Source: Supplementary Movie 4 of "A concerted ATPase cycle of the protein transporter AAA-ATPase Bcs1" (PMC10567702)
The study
The authors use high-speed atomic force microscopy (HS-AFM) to study Bcs1, a seven-subunit transmembrane AAA-ATPase that carries a folded protein across the inner mitochondrial membrane. Purified mouse Bcs1, made in the yeast Pichia pastoris, is packed into lipid membranes, adsorbed on mica and scanned in buffer at ambient temperature.

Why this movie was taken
It is one of a set comparing the matrix-facing surface without nucleotide, with ADP and with ATPγS, an ATP analogue described as non-hydrolysable. Here 10 µM ATPγS is present. There is no fluorescent marker: colour reports height, dark being low and bright being high. Single panel, 100 nm wide, 300 × 300 pixels, 1 frame per second, clock from 1 to 199 s. Scale bar 20 nm. Movies were aligned afterwards, so the image field may shift within black margins.

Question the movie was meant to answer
What does the matrix-facing surface of Bcs1 look like with ATPγS bound, and does it change over time?

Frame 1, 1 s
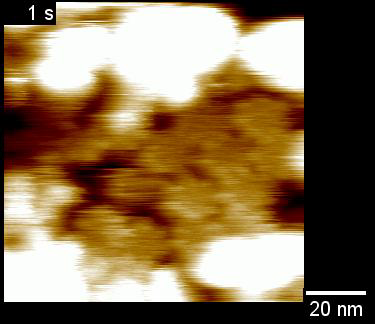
Bcs1 is a seven-subunit AAA-ATPase of the inner mitochondrial membrane. Each subunit has a transmembrane helix, a Bcs1-specific middle domain and a matrix-facing AAA domain that binds ATP between neighbours. Its known client is the Rieske iron-sulfur protein, which folds and receives its cluster in the matrix; its globular domain must then cross the membrane to complete respiratory complex III. A folded domain cannot be threaded through a narrow pore like an unfolded chain. Earlier structures of the mouse protein show a roomy matrix cavity with a mouth about 4 nm wide in the apo and ADP forms; with ATP analogues the cavity shrinks to about a third and the mouth to about 2 nm (PMC11143374). That suggests an airlock-like cycle driven by ATP. Here ATPγS should hold Bcs1 in an ATP-like state, so the tip can test whether the matrix face looks closed, and whether it stays so.

At 1 s, what are probably membrane-embedded Bcs1 heptamers form a crowded patch of intermediate height, with low, blunt mounds roughly 10–15 nm across, about the size expected for one heptamer. I cannot make out seven subunits or a repeated open central cavity. This could fit a contracted face, but tip blunting or mobile domains would also blur a ring. Deep gaps interrupt the patch, and much taller material, probably aggregates or stacked membrane, surrounds it. One frame cannot show whether the surface is stable.

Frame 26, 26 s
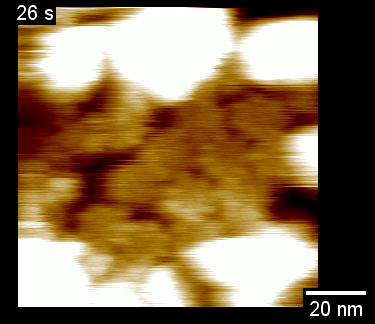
The Bcs1 patch holds its arrangement for 25 s, as expected if ATPγS keeps the heptamers in one ATP-like state. The same low mounds sit between the same deep gaps, and none sinks into a lasting open cavity or visibly swaps places with a neighbour. Their outlines sharpen and blur between scans, but no more than tip contact or scan noise could explain. Crowding probably also keeps the proteins from diffusing. Blunt, unchanging tops fit a contracted matrix face, though individual subunits remain unresolved and a small, fast opening could escape a 1 s scan.

The clear change is at the patch margin. Tall material beside the left-hand gap loses height in steps, showing a rim around a shallow dip from about 9 to 16 s, and a small knob below the upper mass flattens by 13 s. The rim is about 13 nm from crest to crest, nearly twice the roughly 7 nm of the open rings in this study's apo movie, so I would not call it an opening heptamer; loosely bound protein or membrane being moved or removed by the tip is more likely.

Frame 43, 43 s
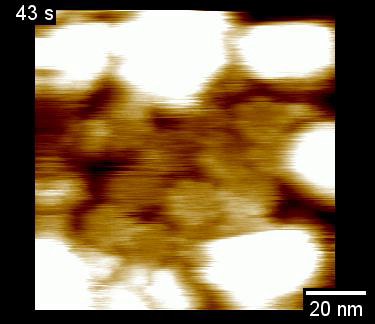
The Bcs1 heptamers still keep their places and blunt tops at 43 s, so the patch continues to behave as ATPγS-held proteins in one state would. The mound near the patch centre stands out more clearly from its neighbours in several scans and is still rounded at 43 s, with no central cavity. Its sharper outline comes and goes, so it probably reflects tip contact or small height and tilt changes, not a conformational switch. It measures about 13–15 nm across at half its height, a plausible width for one heptamer seen through a tip that broadens it.

The upper-left part of the patch is less steady. A knob beside the tall material rises by 35–37 s and is largely gone by 40 s, then a weaker one appears nearer the left-hand gap. Loosely held protein or a mobile, poorly packed heptamer could do this; nothing shows a completed opening and closing cycle.

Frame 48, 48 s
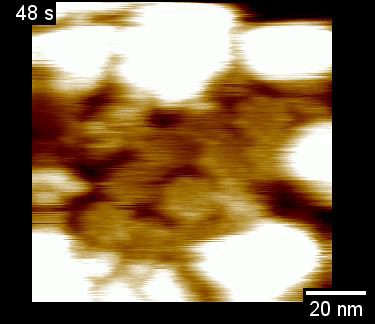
The central Bcs1 heptamer keeps its blunt, filled top through these five seconds, which again fits a matrix face that stays contracted with ATPγS bound. A darker groove now separates it more clearly from the protein above, most evidently from 46 s, yet its top develops no lasting pit. The better outline probably means that the neighbouring contact sits slightly lower or that the tip tracks the edge better; an opening AAA ring should instead lower the centre of the mound.

The less stable material is again at the patch edges. A small knob beside the upper-right protein, present at 43–45 s, weakens at 46 s and is nearly gone by 47–48 s, while the upper-left knob becomes several short ridges. Loosely held protein or tilting of poorly supported heptamers could explain both. Neighbours packed around the central heptamer probably restrain it, so steadiness there cannot be credited to ATPγS alone.

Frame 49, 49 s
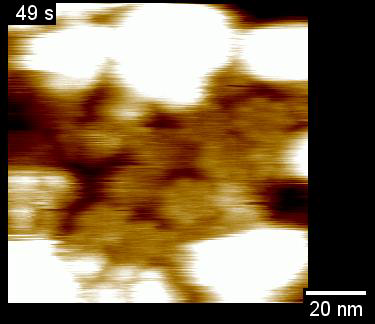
The packed Bcs1 heptamers keep their neighbours and filled tops, so this second gives no sign that the ATPγS-held matrix face opens. The central heptamer still sits below the same groove with no pit in its top. The lower-left protein loses some of its rounded outline, but not by more than the earlier flicker between scans.

The material bordering the left gap is what changes. At 48 s it reaches toward the packed proteins as a narrow wedge, with abrupt scan-line jumps below it. By 49 s its point has drawn back 4–5 nm, close to where it stood at 47 s, it fills more of the space below, and a continuous groove separates it from the patch. The field shifted about 8 nm, exposing more of this material, but that does not explain the change in the part visible in both scans. A wedge that lasts one scan and comes with line jumps suggests loosely held protein or membrane pushed by the tip. Its uneven surface does not identify it as an opening heptamer.

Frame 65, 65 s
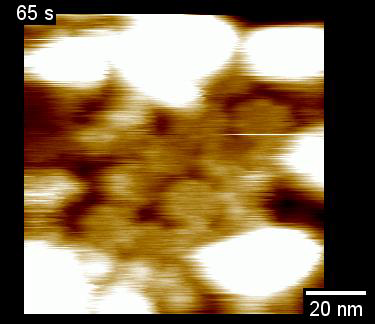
The ATPγS-held Bcs1 heptamers keep their places and filled tops for another 16 s, extending the evidence for a stable, probably contracted matrix face. The upper-right protein becomes better defined from about 50 s, and by 62–65 s it is a flat-topped disc about 17 nm wide, somewhat broader than the central one. A deeper groove around it, with no deep central pit, suggests better tip access or a slight settling of its surroundings rather than a change in its AAA ring. A small dip just below it varies in contrast but stays in one place; it lies where this disc meets the next, so a gap between neighbours is likelier than a cavity.

The border of the right-hand gap is newly restless: from 53 s a short, raised streak flickers there beside the central heptamer and is still present at 65 s. A poorly supported protein or adsorbed material could produce it. Beside the left gap the loose material stays broad until 62 s, then by 65 s is again a wedge with a lowered, streaky part beneath, so the 49 s rearrangement was reversible. Across that gap, an 8 nm knob stands out on a packed protein at 65 s; it is smaller than a heptamer, so it may be a raised part of one or adsorbed material.

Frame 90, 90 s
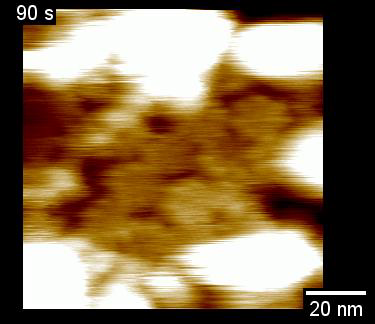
The Bcs1 heptamers keep their neighbours and filled tops through 90 s, so ATPγS-held proteins still show no lasting opening of the matrix face. The upper-right protein is the best test: it stays a flat disc 17–18 nm wide, with at most a shallow central dip, and its edge looks notched at 74 and 90 s. Taking the scans together, about six small lobes keep fixed places round its rim, mostly 40–65° apart. That is close to the 51° of a sevenfold ring, so they probably mark individual AAA subunits, although the seventh is not separated. Much of the patch, most strongly its upper part, looks lower at 82–86 s and recovers by 90 s. Because neighbouring proteins dim together and tall masses smear, a height-baseline or tip-tracking error explains this better than a coordinated contraction.

The 8 nm knob across the left gap is gone by 69 s, and the streak at the right-hand gap by 70 s, which favours briefly adsorbed material or mobile domains over a stable part of the ring. The hollow between the lower-left and central proteins is shallower by 90 s; slight tilting or weaker tip access could explain it. A roughly 8 nm pit below the upper mass persists. It could be a packing gap or a cavity, but without a resolved ring I cannot call it an open heptamer.

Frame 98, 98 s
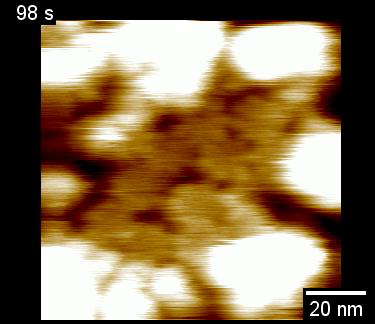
The ATPγS-held Bcs1 heptamers keep their places and filled tops through 98 s, with no lasting central opening, while the material around them rearranges. The upper-right protein is no longer set apart on its outer side: the groove there fills between 95 and 97 s, and by 98 s a small knob about 10 nm wide sits in it. Because the protein's centre neither sinks nor rises clearly, protein or membrane moving into the groove fits better than a change in its AAA ring.

The knob beside the left gap also grows taller from about 95 s and stays so, while the tall mass below the central heptamer draws its left end back by several nanometres and spreads away from the patch. These unsynchronised changes suggest loosely held material, perhaps pushed by the tip. The hollow between the lower-left and central proteins is distinct again by 94–98 s, so its shallowing at 90 s was not lasting settling; variable tip access or slight tilting remains possible.

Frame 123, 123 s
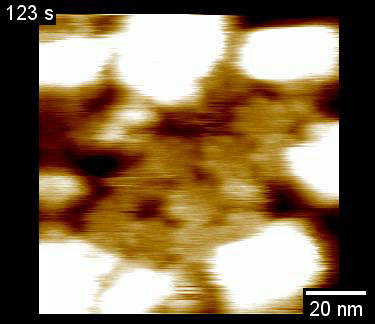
The ATPγS-held Bcs1 heptamers still keep their neighbours, and the well-defined ones their filled tops, so the matrix face shows no lasting opening through 123 s. One change is beside the central heptamer, on the border of the right-hand gap, at the site of the 53–69 s streak. The shoulder there starts to divide by 106 s, and from about 110 s a raised knob persists, about 11 nm long but only 6–7 nm across. The short side is narrower than a heptamer; a poorly supported protein tilting upward, a mobile domain or adsorbed material could produce it. Its position at a free edge suggests that looser packing matters more than a nucleotide-driven switch.

The other change is inside the upper patch. Between 121 and 123 s the surface between the pit below the upper mass and the upper-right protein drops, and the pit opens into a streaky trough reaching that protein. The upper-right disc keeps its height in the same scan lines, so this is a local loss and not a baseline shift. Protein or membrane there may have sunk, tilted or been removed by the tip; without a surrounding ring it is not an opening AAA cavity. The small knob outside the upper-right protein fades by about 106 s, supporting loosely held material there.

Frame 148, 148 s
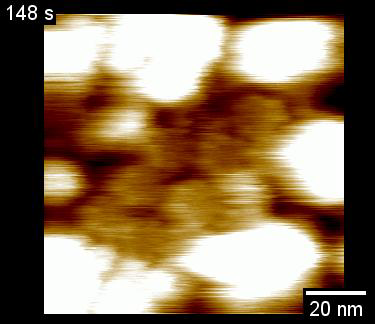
The well-defined ATPγS-held Bcs1 heptamers keep their neighbours and filled tops through 148 s, but the upper patch between them has changed lastingly. The trough between the pit and the upper-right protein does not close: it narrows at 126–130 s, still covers about 100 nm² at 131 s against roughly 10 nm² before 120 s, and reaches about 140 nm² by 148 s, near the footprint of one heptamer. The upper-right protein beside it regains its rounded, notched outline from about 135 s and holds the height it had in the first 90 s, as does the protein beside the left gap. A local loss or sinking of packed protein or membrane therefore explains the lower upper patch better than a baseline shift; nothing shows a ring opening there. The protein below the upper-right one also dims, and the central one starts to by 145 s.

The knob at the right-hand gap persists until 144 s, then breaks into streaks at 148 s, probably because poorly held protein moves under the tip. Beside the left gap, two short ridges merge into one compact knob by about 142 s. The tall mass below the central heptamer extends its left end about 7 nm along the patch in gradual steps, which loose material or poorer tip tracking could produce.

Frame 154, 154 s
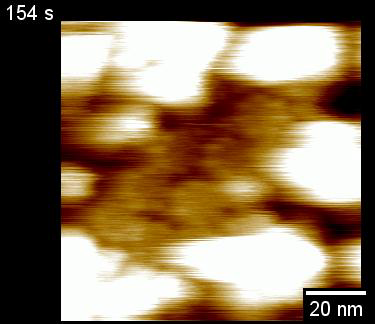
The ATPγS-held Bcs1 heptamers keep their places for another six seconds, and none shows a central opening, but the central heptamer loses height. Its top, already dropping at 145–148 s, settles at a lower level by about 152 s while the proteins beside the left gap and at upper right do not change. Because the fall is local and leaves the top filled, a slight settling or tilt of this protein, perhaps as its support changes, is more likely than an opening AAA ring; a scan-line levelling error beside the tall knob remains possible.

At the poorly supported border of the right-hand gap, the knob that streaked at 148 s was not lost: from 150 s it is compact again, 11–13 nm long but narrower across its short axis, and it flickers in height from scan to scan. From 151 s a shallow, streaky groove runs in from the gap beneath it, and by 154 s it partly separates the knob from the shoulder below. A loosely packed protein settling or tilting, or adsorbed material held at one site, could explain this; the groove does not enclose a ring. The trough between the pit and the upper-right protein stays open. At 154 s that protein blends into its outer neighbour, but tall masses smear too, so one scan does not show a conformational change.

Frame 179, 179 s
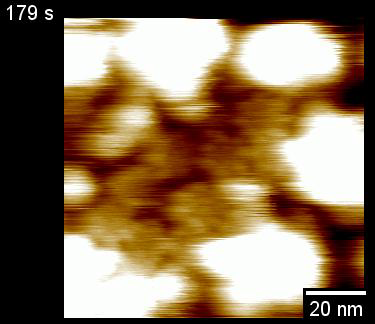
The well-defined ATPγS-held Bcs1 heptamers keep their neighbours and filled tops through 179 s, so the evidence against a lasting opening of the matrix face now spans almost three minutes. The central protein is outlined more sharply at 158 s and again later; its top stays at the lower level it reached by 152 s, without a pit. The sunken strip beside the upper-right protein deepens until about 170 s and spreads toward the groove above the central protein, leaving the discs on its far side standing out. Packed protein or membrane has probably been lost or has settled there, and the surviving neighbours do not move in to fill the space.

The knob at the right-hand gap keeps switching: it flashes tall at 159 s, spreads into a streaky strip by 162 s, is compact and taller at about 164–170 s, dims at 175 s, and by 179 s has a sharp crest above streaks. This repeated reversal at one site favours a tethered, poorly supported protein or domain moving under the tip over freely adsorbed material, although a fast switch cannot be excluded.

Nearby, the tall mass below the central heptamer withdraws its left end by roughly 6 nm, mostly by 162 s. The material beside the left gap divides into two parts by 171 s, and a low ledge appears under the upper mass by about 175 s, probably loose material shifting.

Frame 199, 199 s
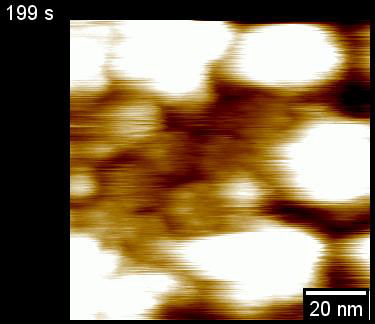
The recognisable ATPγS-held Bcs1 heptamers keep their neighbours to the end of the movie, and none shows a lasting opening of its matrix face in 199 s. The sunken strip between the pit and the upper-right protein regains some height around 180–185 s, beneath the new ledge, but remains open at 199 s, so this part of the patch does not return to its earlier state. The upper-right protein and the hollow beside the lower-left protein lose contrast at 199 s, but tall masses smear too, so poorer tip tracking is likelier than a shape change.

The knob at the right-hand gap is tall at 182 and 189 s, low at 186 and 196 s, and compact again at 199 s. Its return to one site every few seconds strengthens the case for a tethered, poorly supported protein or domain, though not for a nucleotide-driven cycle. The tall mass below the central heptamer extends about 3 nm at 186 s, slips back by 190 s, and reaches about 7 nm in the last smeared scans, so part of this is probably tip tracking. Material beside the left gap merges and flattens.

The absence of opening fits ATPγS arresting the cycle, but crowding may contribute, and this movie alone cannot prove the contracted state.

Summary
Bcs1 is a heptameric AAA-ATPase that carries the folded Rieske protein across the mitochondrial inner membrane. Earlier cryo-EM work suggests an airlock-like cycle, in which a matrix cavity that is roomy in the mouse apo and ADP forms contracts in an ATP-like state (PMC11143374). Here ATPγS should hold the proteins in that state. From 1 to 199 s, recognisable heptamers stay beside the same neighbours. The best-defined tops are flat or blunt and without a lasting central pit: the central protein, about 13–15 nm wide, and the upper-right one, about 17 nm wide with a notched, lobed rim.

The patch is not wholly steady. From 121–123 s the surface between the pit below the upper mass and the upper-right protein sinks and does not recover, and the central protein's top drops to a lower level by 152 s. At the margins, loose material beside the left gap changes shape repeatedly, and a raised spot at the right-hand gap flickers at 53–69 s and, as a knob, from about 106 s to the end. Crowding probably helps hold neighbours in place, so stability cannot be credited to ATPγS alone.

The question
The movie answers in large part. With ATPγS, the matrix-facing surface looks like low, filled, flat discs, most clearly at 48 s (central protein) and 74–90 s (upper-right protein). Averaged scans show about six fixed lobes round the upper-right rim, spaced as a sevenfold ring would allow. In this study's apo movie, averaged rings dip in the centre by more than half their height above the surrounding grooves; here the dip is about a fifth or less. The averaged ADP proteins dip little too, so the missing pit alone separates this state from apo better than from ADP. I see no opening in scans from 1 to 199 s and no conformational cycle. This fits a contracted, arrested state but does not prove it: the tip could hide a 2 nm mouth, openings shorter than about a second could be missed, and outlines at 199 s are too weak to judge.

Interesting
1. The knob at the right-hand gap, about 11–13 nm long and 6–7 nm across, alternates between compact and streaky from 148 to 199 s. It could be a tethered domain or a poorly supported heptamer tilting under the tip. Confidence in the site is high, in the cause low. Varying tip force and scanning faster along one line would separate tip-driven from spontaneous motion.

2. A pit about 8 nm wide below the upper mass opens at 121–123 s into a trough that persists, covering about 140–180 nm² at 148–170 s, near the footprint of one heptamer. A packed protein may have sunk or been lost, or membrane may have settled. The upper-right disc keeps its height, so confidence in a local, lasting change is high, in the cause low. Heights referenced to bare mica and imaging at lower force would test this.

3. The lobes round the upper-right disc keep their places in averages from separate parts of the movie, so they are probably AAA subunits; confidence is moderate, because the seventh is not separated from a neighbour. Sparser packing and a sharper tip should show whether all seven are present and equal.

